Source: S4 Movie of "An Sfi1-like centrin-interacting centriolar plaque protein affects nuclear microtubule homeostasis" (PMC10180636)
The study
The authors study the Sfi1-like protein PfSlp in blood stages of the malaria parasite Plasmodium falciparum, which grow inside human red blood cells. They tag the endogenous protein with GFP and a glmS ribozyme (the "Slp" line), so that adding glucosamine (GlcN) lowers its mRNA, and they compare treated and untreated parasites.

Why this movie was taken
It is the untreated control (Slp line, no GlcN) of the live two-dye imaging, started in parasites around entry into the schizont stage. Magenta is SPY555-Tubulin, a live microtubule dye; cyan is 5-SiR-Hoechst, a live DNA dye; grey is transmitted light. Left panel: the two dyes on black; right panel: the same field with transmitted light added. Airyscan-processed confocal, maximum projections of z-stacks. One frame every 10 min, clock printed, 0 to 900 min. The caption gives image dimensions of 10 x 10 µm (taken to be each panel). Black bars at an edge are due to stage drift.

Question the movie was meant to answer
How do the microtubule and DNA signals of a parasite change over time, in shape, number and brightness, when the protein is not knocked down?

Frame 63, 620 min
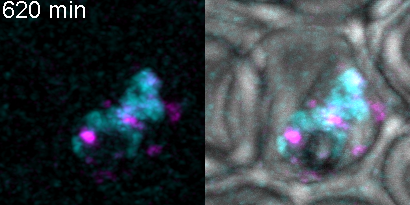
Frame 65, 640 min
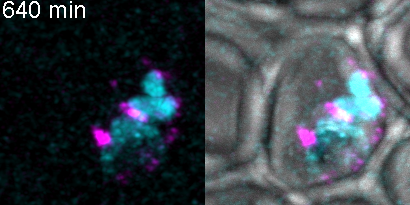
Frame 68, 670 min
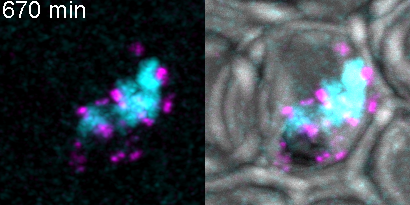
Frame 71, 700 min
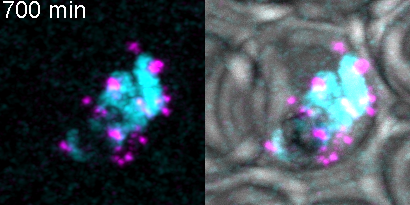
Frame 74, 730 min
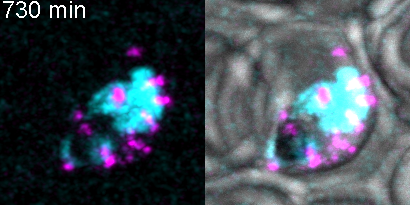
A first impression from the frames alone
Many DNA-free tubulin spots appear as the third round of mitosis ends, well before any visible segmentation. Seen: until about 600 min almost all SPY555-Tubulin lies on or at DNA, about one focus per nucleus. From 610-620 min faint spots without Hoechst signal appear, by 660 min there are many, and by 860-900 min they are ragged clusters and wedges. Known: blood-stage mitotic microtubules are intranuclear, and subpellicular microtubules are linked to nuclei near their last mitosis. Inference: this may be an early extranuclear tubulin pool, such as cytoplasmic nucleation sites, premature subpellicular arrays or remnants of disassembled interpolar spindles. Onset coincides with third-round spindle exit, so tubulin released from spindles could seed it. Non-specific dye in vesicles or membranes remains a serious alternative.

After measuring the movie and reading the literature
Microtubule-dye spots away from DNA in dividing malaria parasites
In one filmed malaria parasite, partway through its nuclear divisions, small spots of microtubule dye appear with no detectable DNA under them, earlier than microtubules outside the nucleus have been described in fixed cells, but nothing in the movie proves that the spots are real microtubules or lie outside the nuclei.

The evidence is one parasite, and the tests that would identify the spots (independent tubulin label, nuclear-envelope marker, depolymerisation, a second untreated two-dye cell) cannot be run on these files.

In early schizonts microtubules are thought to be confined to the nuclei, with small cytoplasmic ones appearing near the last mitosis. Here, to about 600 min, tubulin dye sits on DNA: 4 of 89 peaks are off it. At 620-730 min 68 of 223 are off it, 30 of them bright; at 740-900 min 36 of 337. They form a chain along the lower edge of the parasite and flank the nuclei. Of the 68, 42 have no DNA within 0.5 µm, and 39 have none nearby even when the frames before and after are pooled. The DNA test detects 17 of 18 tubulin peaks on dim early nuclei. Thirty-one of 68 are found again in the next frame, against 19% by chance; later spots persist weakly, 11 of 36. The late wedges mostly touch DNA. So the observation holds for 620-730 min and is weaker afterwards.

It repeats in 0 of 1 testable movie. The knock-down with both dyes has dim off-DNA peaks but 0 of 45 bright; having few nuclei, it is not a matched control. The untreated tubulin-only movie shows foci multiplying from about 4 to 29, with DNA unknown. Two others carry puncta over neighbouring cells, so the dye can mark things other than spindles.

I favour tubulin polymer outside the nuclei, about 40%. Plaques tethered to the plasma membrane and basal rings at 3-5 nuclei make a cortical site available. Microtubule tips in the chromatin-free nuclear compartment are a close rival, about 30%, because 26 of 68 spots have DNA within 0.5 µm. Dye- or light-induced polymer and non-specific dye remain. Seeding by third-round spindle exit is not supported: lower-edge spots precede elongation of the nearest spindle.

The paper does not report the spots. It states that no cytoplasmic microtubules are observed in early schizonts, and attributes multiplying dots to nuclei. It stops analysis 450 min after spindle formation for fear of phototoxicity and dye changes; the spots start after that, the largest caveat. The nearest paper shows cytoplasmic microtubules at ~15n; another saw none in schizonts. What would be new is the early onset, in one cell. Expansion microscopy at 4-8 nuclei with nuclear-envelope and polyglutamylation markers, and a depolymerizer in live cells, would decide it.

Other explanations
(1) Intranuclear microtubule tips or poles in the chromatin-free compartment, or faint nuclear lobes: about 30%. FOR: that DNA-free compartment is established; 26 of 68 spots have DNA within 0.5 µm, and 1 of 18 control peaks (a hemispindle tip) itself fails the DNA test; DNA later spreads under the lower chain at 750-770 min. AGAINST: several separate spots with no DNA, some up to about 1 µm away. (2) Polymer or damage induced by dye and light: about 15%. FOR: authors discarded data beyond 450 min after spindle formation because of possible phototoxicity and altered Hoechst permeability; spots begin about 530-540 min after it; live DNA dyes can inhibit mitosis. AGAINST: S1 without DNA dye also multiplies foci, but their DNA status is unknown. (3) Non-specific dye in vesicles or membranes: about 15%. FOR: S2/S3 puncta over neighbouring cells; parasite haze rises 1.5 to 3.7; S5 dim off-DNA peaks, 45 of 113 at 620-900 min. AGAINST: none of those 45 is above 100, here 30 of 68 are; one outside punctum only. (4) Noise, drift, channel shift: <2% for the whole effect, though motion may account for part (68 to 39).

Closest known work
Nearest: PMC10055389 (opened; preprint of eLife PMC10727503, not opened): small PolyE-positive cytoplasmic microtubules between outer centriolar plaque and plasma membrane in schizonts approaching or past the final mitosis (~15n); CINCH rings from 3-5 nuclei. Same: non-nuclear cortical tubulin before completed segmentation. Left as new, if real: onset during the third division (about 4-8 nuclei by spindle count), live, in one cell. PMC8473725 (opened): same dyes in stills; 'At no point did we detect astral or extranuclear microtubules in schizonts'; direct contrast. PMC10470535 (passages opened): same dyes, no DNA-free foci in passages read. PMC7302870 (passages opened): several apical buds per nucleus in early segmentation; not microtubules. PMC11237077, PMC9419145: abstracts only.

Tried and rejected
Lax DNA limit, which inflated off-DNA counts, replaced by 4 SD. My earlier 'no Hoechst within 0.3 µm' was circular with the selection and is replaced by the 0.5 µm count, 42 of 68. First registration was clipped; redone, same 31 of 68 early, 11 of 36 late. Motion between channels: reduces 68 to 39 at the strictest, does not remove the effect. Fixed channel shift: offset directions vary. Noise: rejected by brightness. Late wedges as DNA-free: rejected. Spindle-exit seeding: order of events does not fit for the nearest spindle.

